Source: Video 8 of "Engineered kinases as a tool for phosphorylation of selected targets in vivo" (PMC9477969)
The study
The authors fuse kinase domains to small protein binders that recognise fluorescent proteins, aiming to direct a kinase to one tagged target in chosen tissues of living Drosophila embryos. N-Rok::dGBP1 joins the constitutively active Rok kinase domain to a GFP nanobody designed to be degraded when no GFP is present. Its intended target is Sqh::GFP, the myosin II regulatory light chain.

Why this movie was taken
To examine dorsal branches of the embryonic tracheal system, in which tip cells lead and stalk cells trail, with and without the kinase. Left: control (sqh_Sqh::GFP, kniGal4). Right: the same plus N-Rok::dGBP1. kniGal4 drives expression in dorsal and ventral branches but not the dorsal trunk. Top: merge of Sqh::GFP (green) and LifeAct-mRuby (magenta, F-actin); bottom: LifeAct-mRuby alone (grey). Dorsolateral views, confocal projections, 4 min intervals, printed clock 0 to 160 min. Scale bar 10 µm.

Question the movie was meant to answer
Does expressing the engineered kinase in dorsal branches change filopodia, cell migration or the contacts branch cells make, compared with control, and how is Sqh::GFP distributed?

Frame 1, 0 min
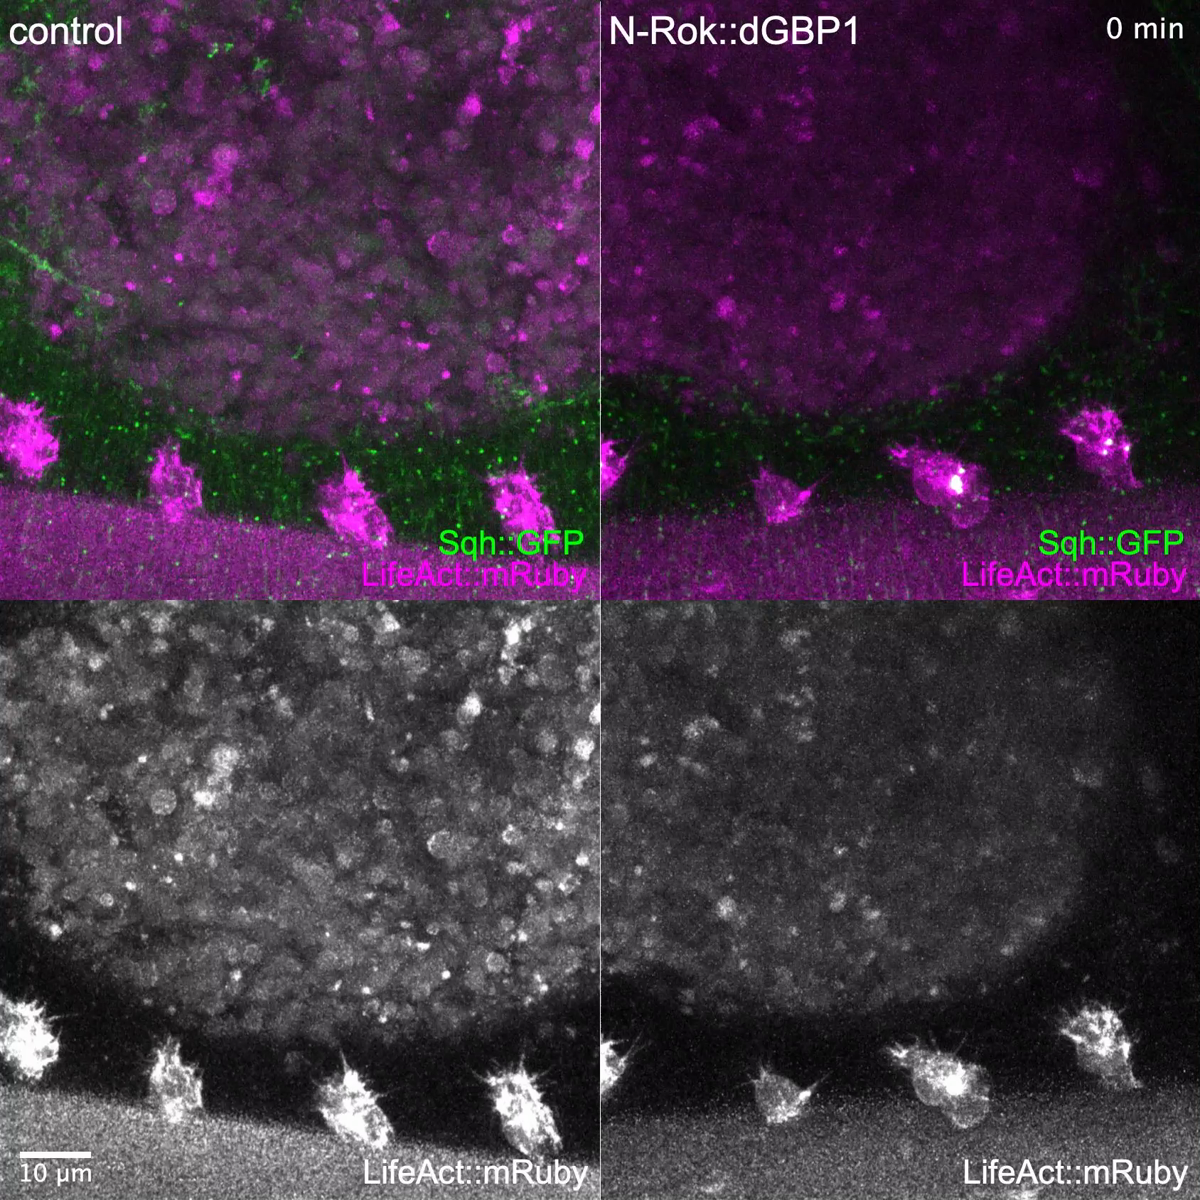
Each segment of the embryo sends a dorsal branch of its tracheal network toward the dorsal midline. In work on wild-type embryos, FGF (Branchless) from nearby tissue activates its receptor on the tip cells, and their pull is thought to make the stalk cells lengthen and intercalate into a thin tube [PMC7729023]. Rok normally phosphorylates the myosin light chain Sqh, promoting myosin II assembly and contraction. Here the nanobody should bring constitutively active Rok to Sqh::GFP in branch cells only, testing how excess contractility affects protrusion, migration and cell contacts.

The branches are at an early stage, with LifeAct marking compact, separate groups of cells just ventral to the large dorsal mass, probably granular yolk seen through the amnioserosa. Control groups bristle with F-actin filopodia, many pointing dorsally, so their tip cells are already exploring. Kinase-expressing cells also make filopodia, so protrusion is not abolished. Myosin already differs: the middle kinase group holds a bright Sqh::GFP focus of about 4 µm² on its densest F-actin, and its posterior neighbour holds smaller ones. Control branches carry no more Sqh::GFP than the tissue around them, probably epidermis, where it forms small puncta. That fits local kinase-driven myosin assembly, though one time point cannot show contraction.

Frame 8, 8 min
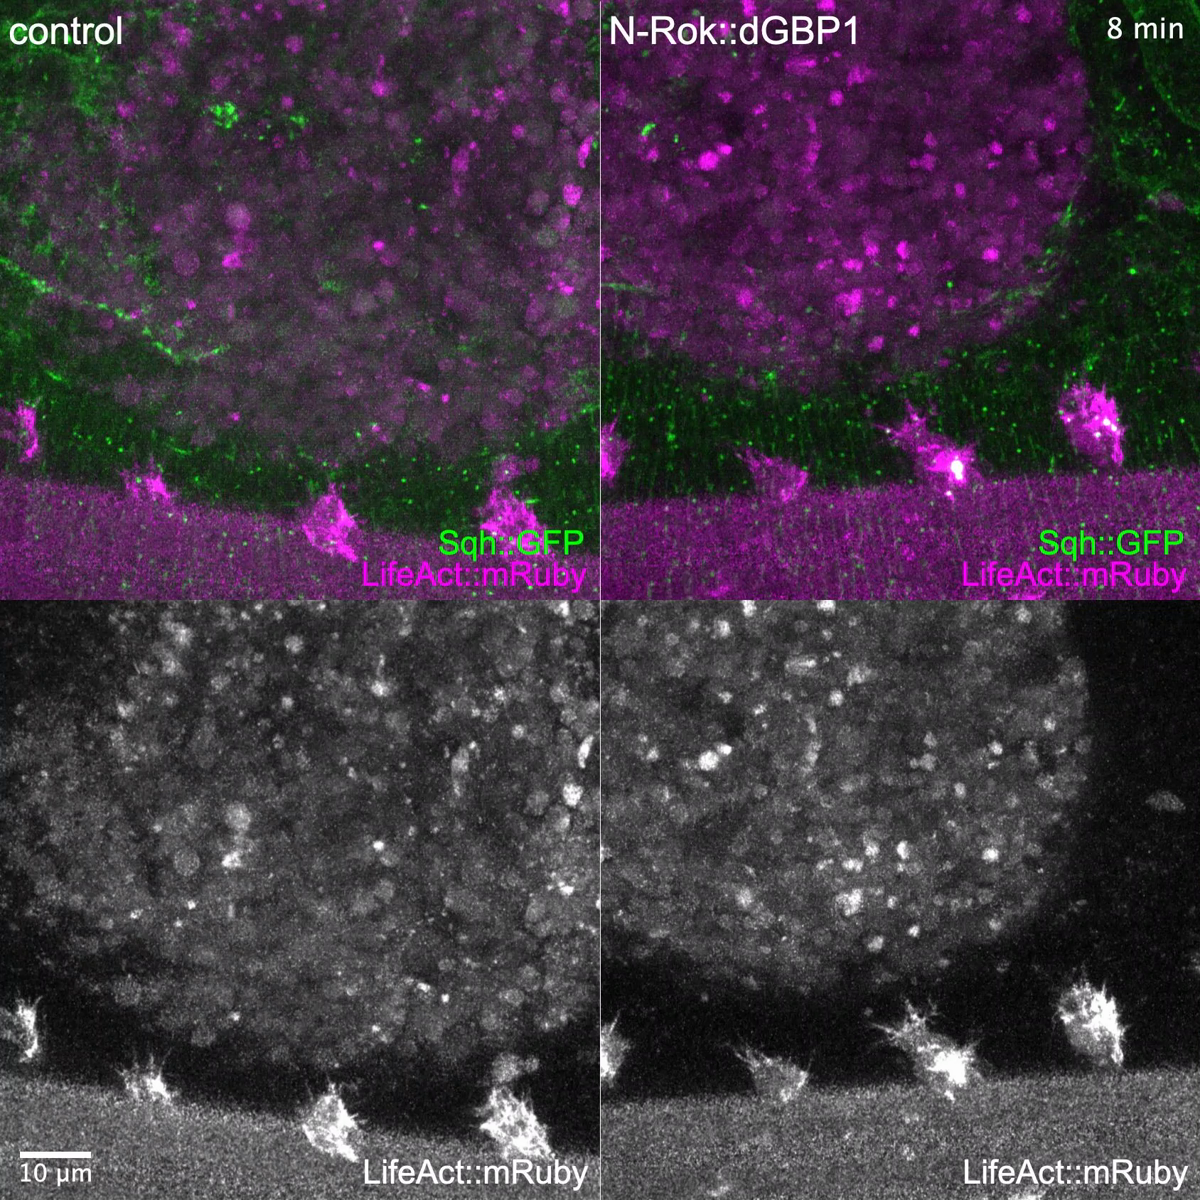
The kinase-expressing branches are probably holding myosin II in persistent actomyosin clusters while continuing to protrude. The Sqh::GFP/F-actin focus in the middle group is still there after 8 min at about the same size, too long for a typical brief contractile pulse, and smaller foci mark the group posterior to it. Control branches still have no counterpart despite their strong LifeAct signal. That fits local kinase-driven myosin assembly, although phosphorylation and tension are not measured here.

Actin polymerisation at the front is not blocked. The middle kinase group spreads filopodia dorsally from a more angular front, and its anterior neighbour also extends a few. The middle group's dim, rounded ventral lobe is no longer seen at 4 min, but the band of diffuse ventral signal now reaches that level and may simply hide it, so this is not evidence of contraction. Control tips also keep remodelling filopodia. Some control groups look smaller, but their tissue shifts ventrally, probably through drift or a focal change, so neither retraction nor a migration difference can be inferred.

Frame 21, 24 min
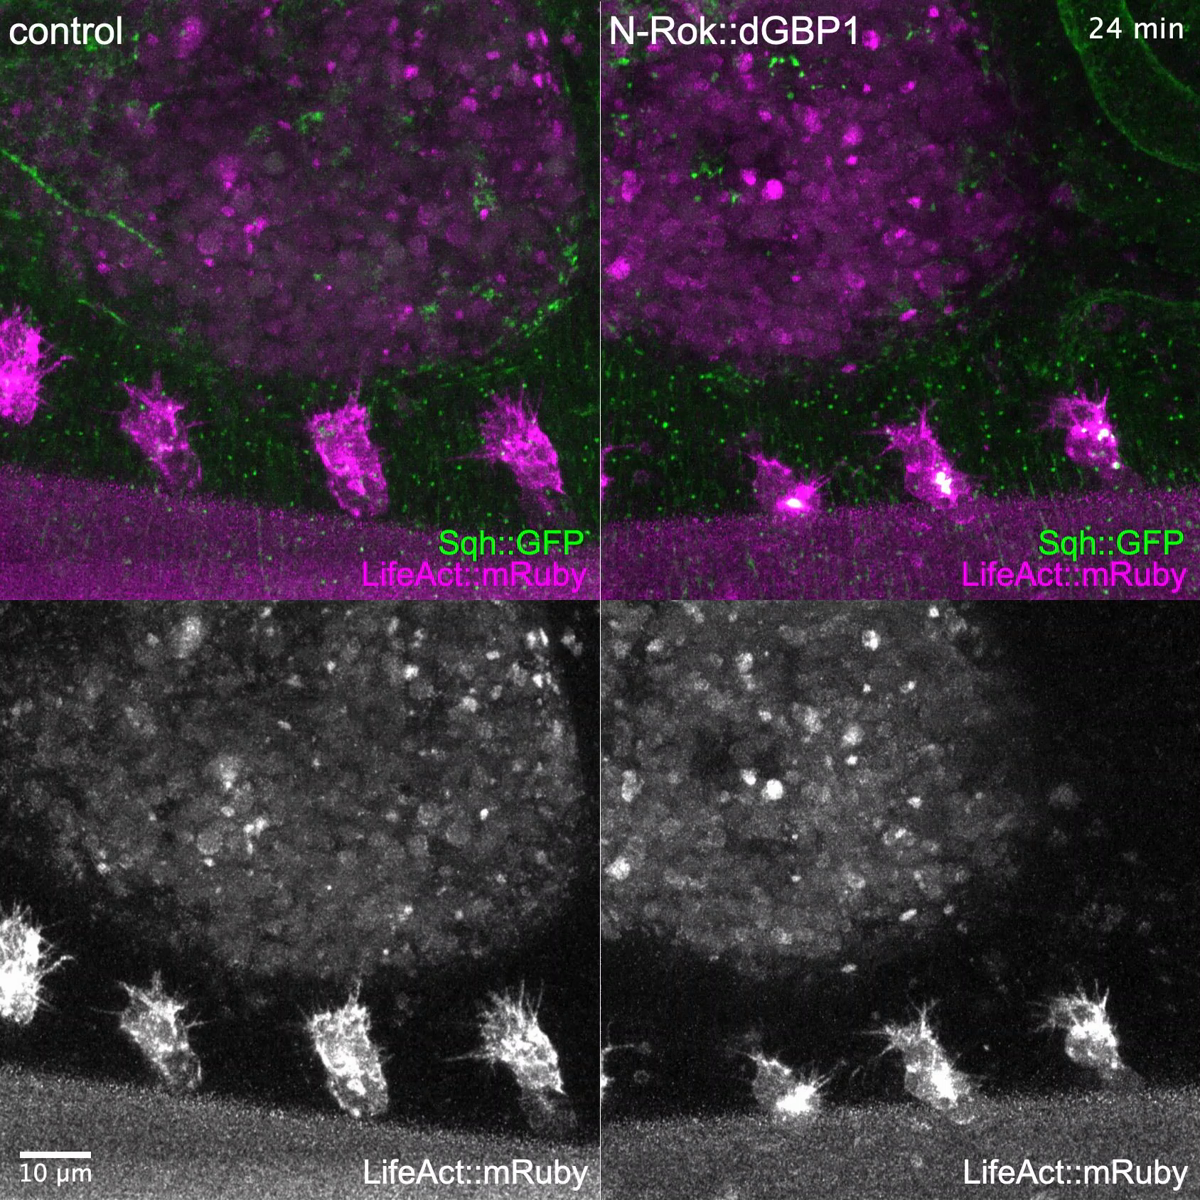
Kinase-expressing branches are sustaining actomyosin clusters in the cell bodies while actin keeps polymerising at the front. The middle group's Sqh::GFP/F-actin focus has now lasted the full 24 min. It sits behind the filopodia-bearing front but ahead of a dim, rounded rear lobe that has come back into view, so myosin gathers within the group rather than at its very end. The posterior group holds smaller foci, one along its body and one nearer its base, and the anterior group shows a strong one at its base. That one may be newly visible rather than newly built. Control branches, now seen more fully, still lack comparable foci, strengthening the link to the kinase. Persistent Rok activity probably favours myosin assembly over turnover, although local F-actin crowding could contribute.

Control groups appear suddenly larger and more dorsal between 20 and 24 min, with broad bodies and dense filopodia. This probably includes refocusing, because the Sqh::GFP cable, likely at the dorsal epidermal edge, fades from much of the view at the same step. The smaller kinase groups therefore do not yet establish slower migration.

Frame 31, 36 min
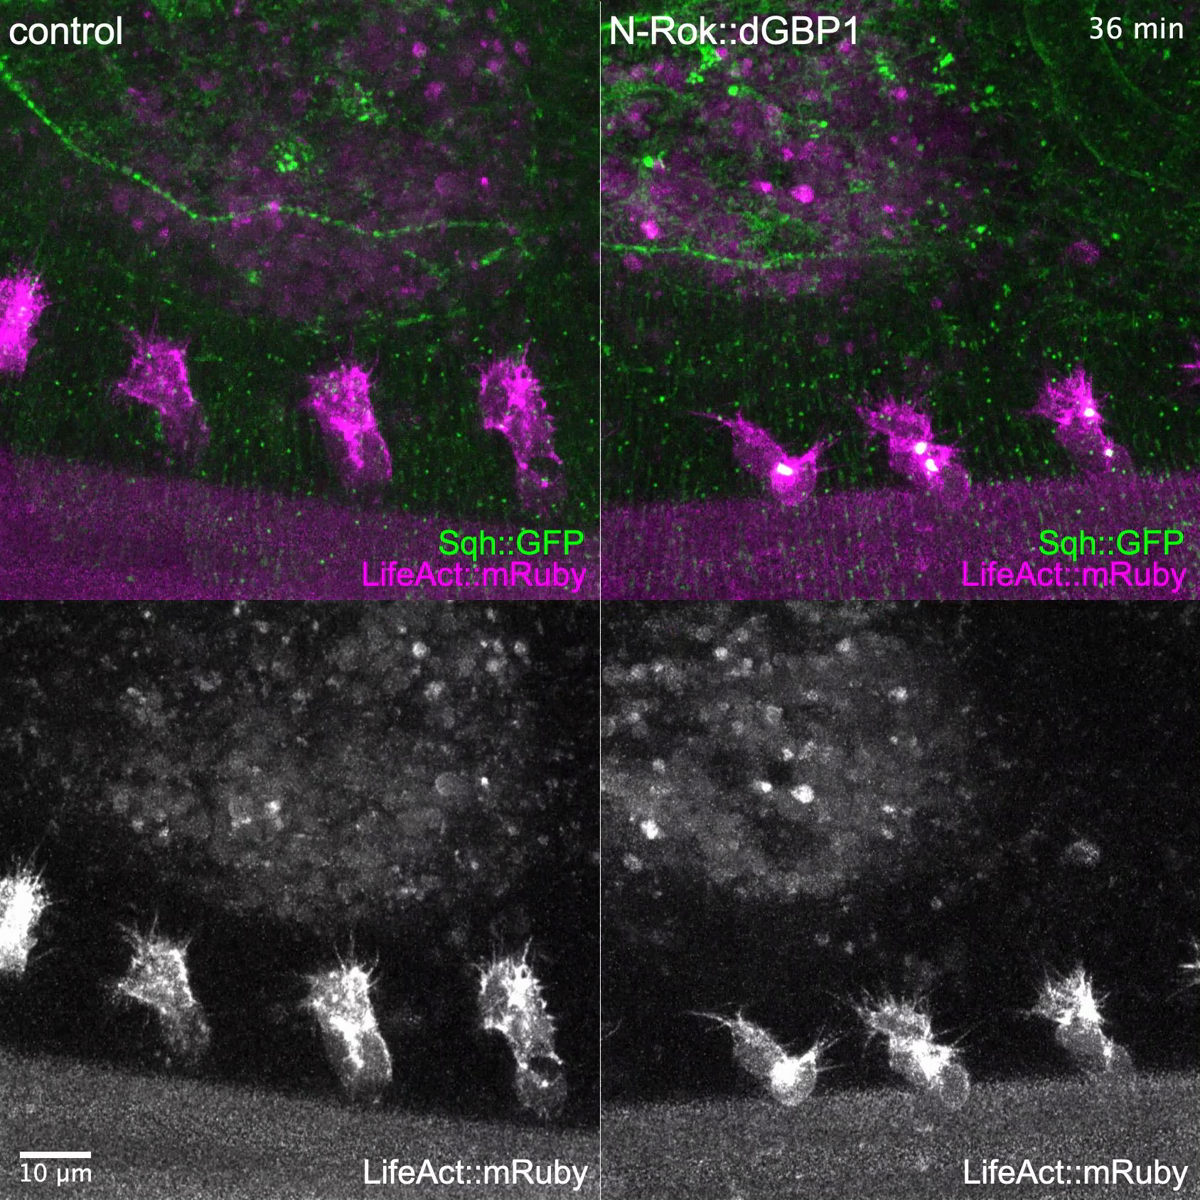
The kinase-expressing branches keep their actomyosin foci for another 12 min, and their cells now seem to protrude in less unified directions. The middle group's single focus elongates along the branch and by 36 min has become two, about 3 µm apart, each with roughly half the earlier area, as if cells sharing one cluster are being pulled apart. The anterior group has opened into a fork by 32 min. One arm sends long filopodia dorsally and anteriorly, the other points posteriorly, and the Sqh::GFP/F-actin focus sits where they meet. Myosin there may be contracting the shared cell body while actin polymerises in each arm, although a contact between cells is equally possible because membranes are unmarked.

Control branches stay coherent, with an F-actin-rich, filopodia-bearing tip and a dimmer stalk, and still lack such foci. Tips of both genotypes advance only slightly, partly with tissue drift, so no speed difference is established.

Sqh::GFP also marks a beaded cable at the probable epidermal margin in both embryos, resembling the dorsal-closure cable, so myosin outside the branches still assembles normally.

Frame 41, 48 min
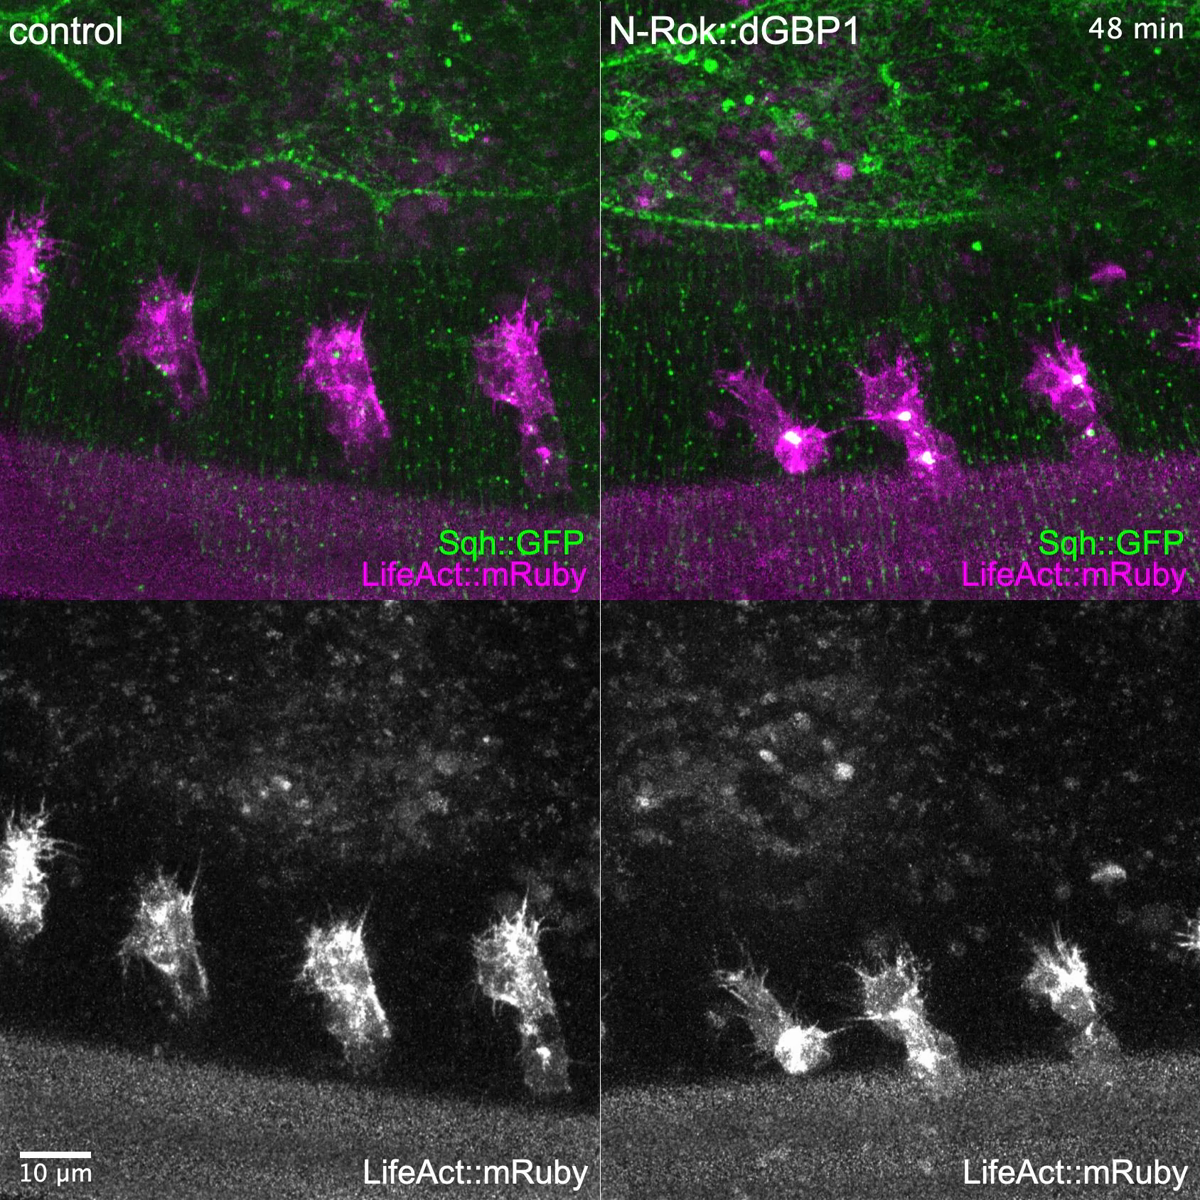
Two kinase-expressing branches appear to have made contact with each other. By 48 min, a thin F-actin strand joins the ventral body of the anterior group to the side of the middle group, ending close to Sqh::GFP-rich foci in both. Filopodia from the two groups probably met and held, so that contractile foci may now pull on the link. Overlap in projection remains possible, and one time point cannot show adhesion or tension. Control neighbours stay separate, and in normal development a dorsal branch fuses with its partner across the midline instead.

The anterior group's posterior arm has shortened into a rounded, focus-bearing body while its dorsal-anterior arm stays extended, as expected if myosin rounds one part while actin protrudes elsewhere. The middle group's two foci have moved apart along its length, suggesting the branch is stretching.

Control tips keep renewing filopodia. One control base now holds a small F-actin spot with little Sqh::GFP, so bright actin alone is not kinase-specific. Both genotypes advance similarly, partly through drift.

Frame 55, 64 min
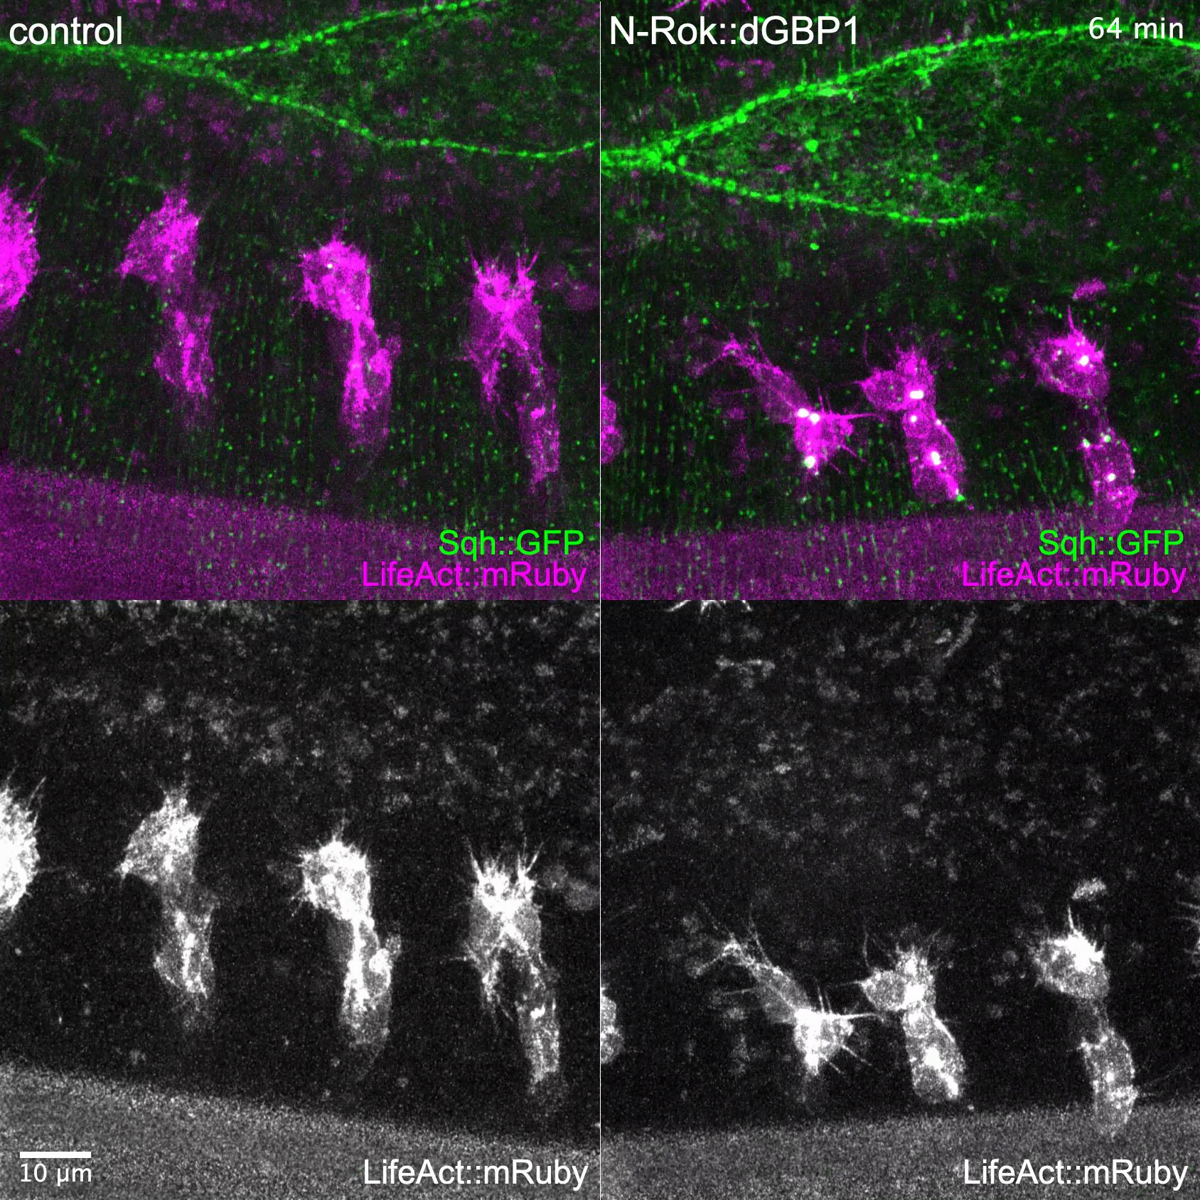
Control branches are now lengthening: F-actin-rich tip cells move dorsally while the stalk bases stay further back, opening a narrow neck between them. Tip-to-base distance grows from roughly 16-24 to about 28-31 µm. Some of that is stalk newly exposed around 60 min, but the neck itself shows real stretching. Tip traction is probably drawing out the stalk, as before intercalation.

Kinase-expressing branches respond unevenly. The posterior one also draws out a thin, dim neck, so excess myosin activity does not block elongation, whereas the middle one lengthens less, its two foci separating only from about 6.6 to 9 µm. In the anterior group, the bulky Sqh::GFP/F-actin focus resolves into several by 60 min, and its ventral body sprouts filopodia in many directions. The F-actin link to the middle group thickens into several strands at 56 min, then becomes a pointed process with filopodia around it, still bridging most or all of the gap at 64 min. A real, constantly remodelled contact is therefore more likely than chance overlap.

In both embryos, Sqh::GFP cables now converge at a corner, consistent with dorsal closure, although reframing around 60 min exaggerates the step. The tissue they enclose is probably amnioserosa.

